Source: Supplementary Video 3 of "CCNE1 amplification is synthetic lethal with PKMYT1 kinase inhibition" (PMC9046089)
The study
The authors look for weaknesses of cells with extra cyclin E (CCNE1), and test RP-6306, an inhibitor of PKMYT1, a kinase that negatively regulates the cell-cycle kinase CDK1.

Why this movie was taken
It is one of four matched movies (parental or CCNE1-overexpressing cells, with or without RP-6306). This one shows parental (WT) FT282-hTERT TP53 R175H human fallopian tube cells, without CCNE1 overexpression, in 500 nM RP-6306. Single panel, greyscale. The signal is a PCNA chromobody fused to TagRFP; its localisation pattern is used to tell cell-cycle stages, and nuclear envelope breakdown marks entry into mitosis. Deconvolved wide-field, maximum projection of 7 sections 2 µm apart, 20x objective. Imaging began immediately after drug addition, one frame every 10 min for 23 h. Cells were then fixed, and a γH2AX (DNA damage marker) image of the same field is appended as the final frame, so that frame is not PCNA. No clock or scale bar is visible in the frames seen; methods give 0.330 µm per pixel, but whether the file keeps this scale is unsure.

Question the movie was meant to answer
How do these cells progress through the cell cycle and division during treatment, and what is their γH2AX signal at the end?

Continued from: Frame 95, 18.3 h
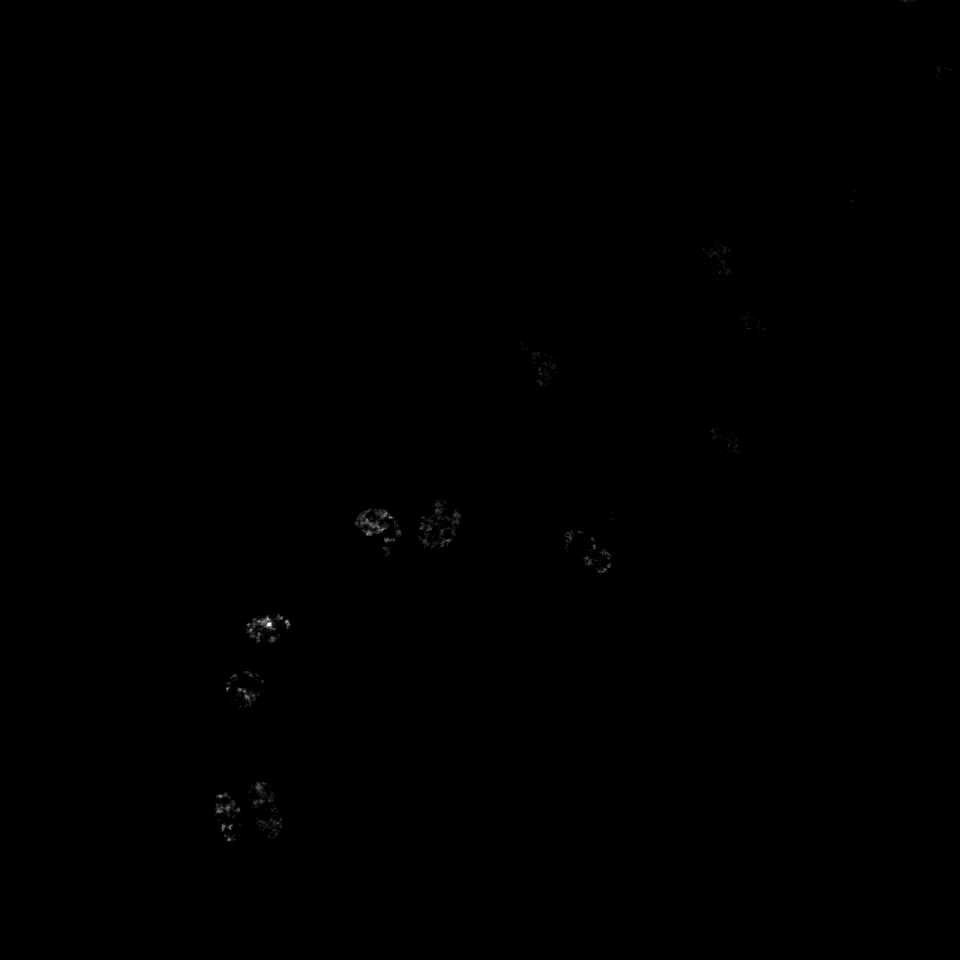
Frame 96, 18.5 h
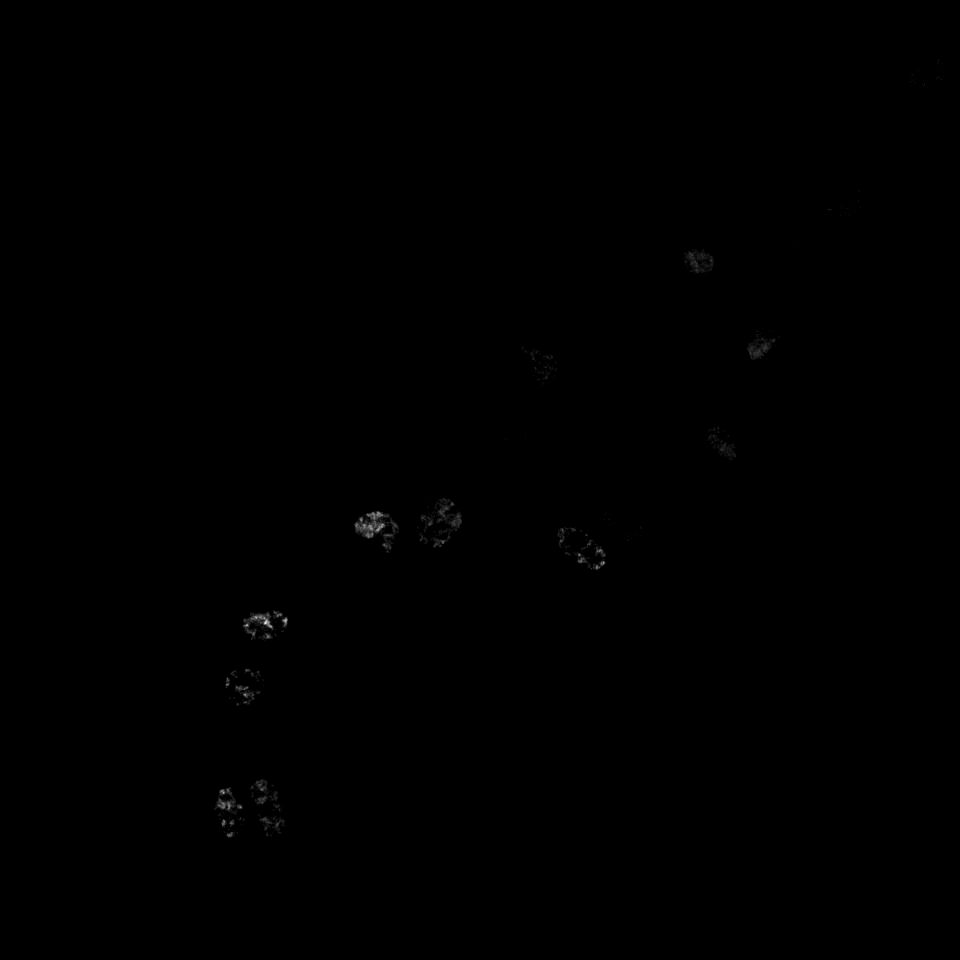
Second-cycle replication continues in the PKMYT1-inhibited daughters, with little change in 10 minutes. Nuclei already judged to be in S phase keep PCNA in foci or meshwork, as expected for a step lasting hours, and none spills it into the cytoplasm.

The clearest support is in the lobed nucleus right of the mesh-patterned sisters. For a third frame it holds its shape, and PCNA now traces most of the rim around two dark spaces, with brighter foci in its lower half. The dark spaces are probably large nucleoli or chromatin not yet replicating, so one nucleus in S phase fits better than two touching sisters. The leftmost daughter's brightest focus breaks into a finer mesh, consistent with more origins firing, though one frame is weak evidence.

Two upper-right daughters become more compact and evenly filled without clear foci. They are probably still in G1 and changing shape or focus, since their brightness has flickered before.

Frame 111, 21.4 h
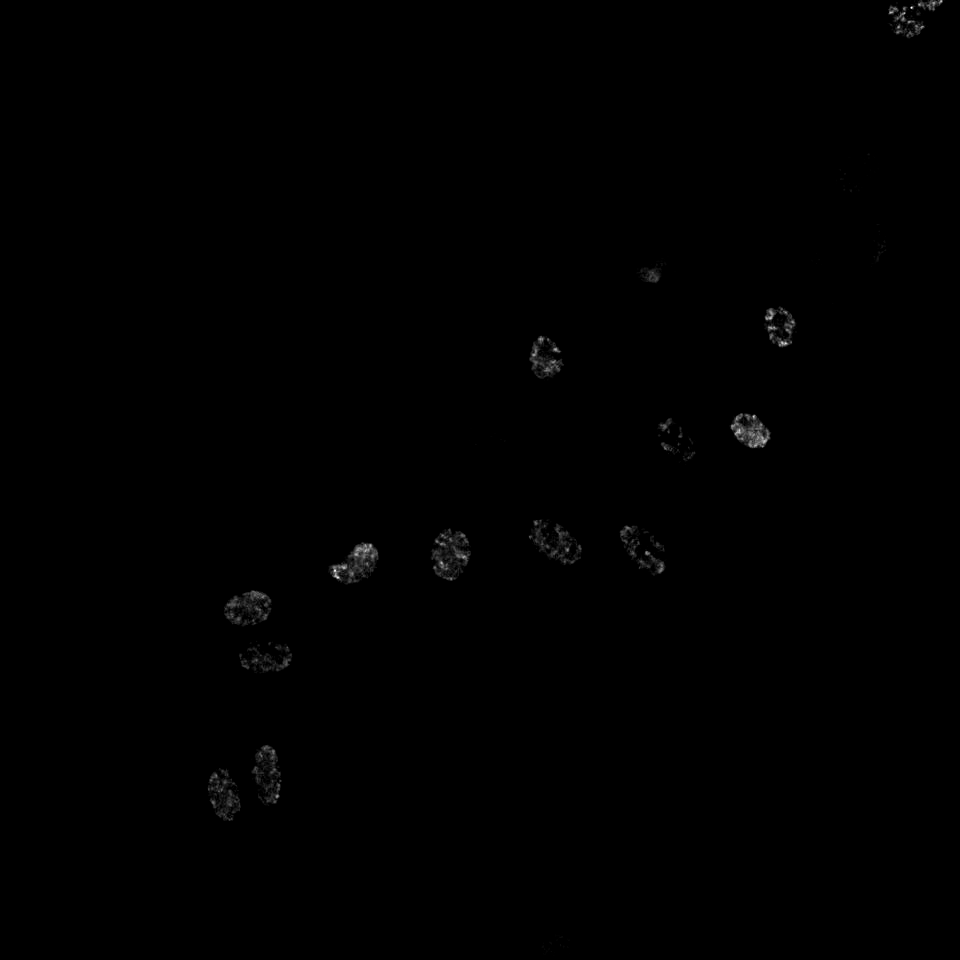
The second S phase now spreads to most of the remaining daughters, and another two and a half hours of PKMYT1 inhibition push none of them visibly into mitosis. In the group at upper right and centre, dim nuclei gain bright PCNA foci one after another, by about 16.2, 16.8, 17.2 and 17.7 h (at 10 min per frame), and hold them while the signal climbs, as expected when clamps load at firing origins. The second is the budded central nucleus, so its misshapen form does not prevent S-phase entry. Their earlier dimness therefore probably was G1. Traced to their divisions, G1 lasted from about 4 h to nearly 8 h, and the sisters from the first cell to divide differ by about 1.5 h. One small nucleus above them stays dim, and two with foci enter at the top edge.

The faint specks beside the lobed nucleus become a nucleus with foci by about 17.3 h. If they are sisters, they differ by roughly one and a half hours, so near-synchrony is not universal. The lobed nucleus itself fills into one oval, settling that it is single.

In the leftmost and lower-left pairs, coarse foci become finer and more even, probably as replication spreads through euchromatin. The left mesh-patterned sister carries a persistent protrusion, suggesting a misshapen nucleus.

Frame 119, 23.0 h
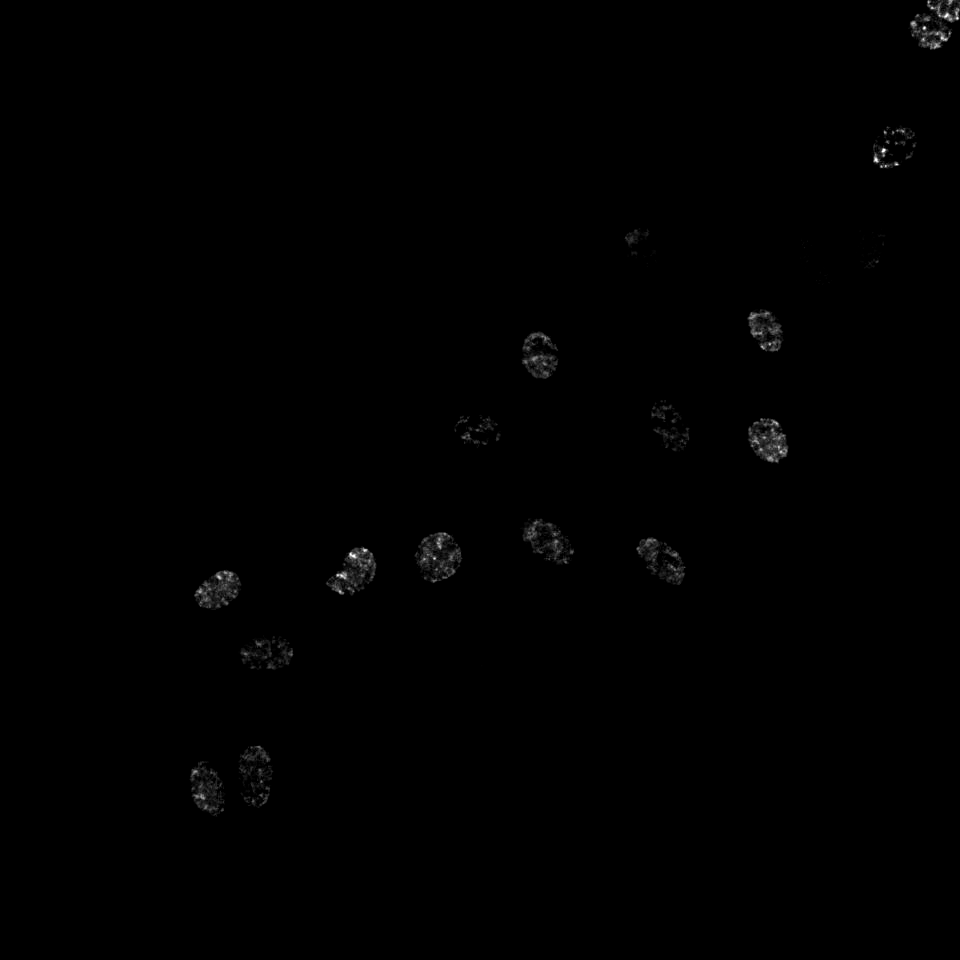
Two more PKMYT1-inhibited daughters switch on replication late. Above the mesh-patterned sisters, a nearly invisible daughter of the central cell shows scattered PCNA foci from 19.2 h (at 10 min per frame) that persist to this frame at 19.7 h. Near the upper edge, a faint outline gains foci from about 19.2 h that soon brighten, as expected when clamps load at firing origins. Counted from their divisions, the first spent about 7.5 h in G1 and the second probably about 5.5 h, so the 3–4 h of the earliest daughters does not fit every cell.

Cells that started earlier progress within S phase: the lobed nucleus's probable sister and the uppermost replicating nucleus of the upper-right group trade coarse, gap-separated foci for finer, more even PCNA. The mesh-patterned sisters keep foci after about six hours, and no nucleus visibly enters mitosis, so CDK1 apparently stays restrained during this S phase too, probably through WEE1. The small dim nucleus flickers without lasting foci, probably still in G1. Whether these cells carry DNA damage needs γH2AX.

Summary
In these cells PKMYT1 and WEE1 both restrain cyclin B–CDK1, and RP-6306 removes the PKMYT1 part. The cells nevertheless kept DNA replication ahead of mitosis. (Times here are at 10 min per frame, so that the 139 PCNA frames span 23 h.) At 0 h essentially all nine PCNA profiles looked to be in S phase. Over about 4–9 h, fine PCNA foci coarsened in one nucleus after another, as late-replicating chromatin took its turn. Two cells cleared their foci by 8.8 h, then broke down their nuclear envelopes and divided by 9.8–10.0 h. Four more entered mitosis by 11.0 h, and the neighbouring pair had divided by about 13.3 h. Daughters became dim, as expected in G1, and reloaded PCNA one after another from about 13.5 h. By 23.0 h about 18 nuclei were visible, including sixteen at positions fitting two daughters from each of the eight divisions. All carried foci or meshwork, the mesh-patterned sisters had reached late S, and none was visibly in mitosis. The probable explanation is that WEE1 alone, with normal cyclin E, is enough to hold CDK1 back during replication.

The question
The cell-cycle answer is fairly clear. All eight original cells that stayed in view lost their PCNA foci before envelope breakdown, divided about 20–40 minutes after it, and left two daughters; the two-lobed cell's products were the hardest to follow. No cell visibly entered mitosis with an S-phase pattern, and none stalled there for hours. In the matched CCNE1-overexpressing movie with the same drug, at least two cells round up directly from a speckled S-phase pattern and stay round for an hour or more.

The final frame shows γH2AX. Nearly every replicating nucleus in that field carries discrete foci, from a few to about thirty. They are strongest in the mesh-patterned sisters, the lower-left pair and the lower of the leftmost pair, and do not track PCNA brightness. No nucleus is uniformly filled with signal or shattered. Untreated parental cells show foci of similar strength, whereas CCNE1-overexpressing cells with drug end with intensely stained, fragmented nuclei. So this parental field shows no clear damage beyond its untreated match, with the limits that each movie is one field, display scaling may differ and no statistics are possible.

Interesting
First, PKMYT1 loss did appear to change these cells: G2 was short. From last PCNA focus to envelope breakdown took about 40–80 minutes in eight cells, and about 1.7 h in one at the field edge, against about 2.3–3.3 h in five untreated cells and 129 minutes in HeLa (PMC3447815). PKMYT1 may therefore mainly time G2, while WEE1 protects S phase. Confidence is fairly high for the difference, moderate for its cause; phospho-CDK1 staining and more fields would test it.

Second, the cells began in S phase together and their divisions clustered within about four hours, yet their daughters' G1 ranged from about 3 to nearly 8 h. Prior synchronisation, clonal relatedness or chance could explain the clustering. With no clear G2 cell at the start, the first eight hours tested the drug only on S phase; longer imaging before drug addition would help.

Third, the two-lobed cell became one round mitotic cell, and two daughters had a bud or persistent protrusion but still entered S phase. Errors from before the movie could explain the first. The others may be drug-related, since PKMYT1 inhibition hastens anaphase and causes micronuclei in other human cells (PMC13354794). Confidence is low; lamin and histone markers would separate binucleate cells, lobed nuclei and micronuclei.

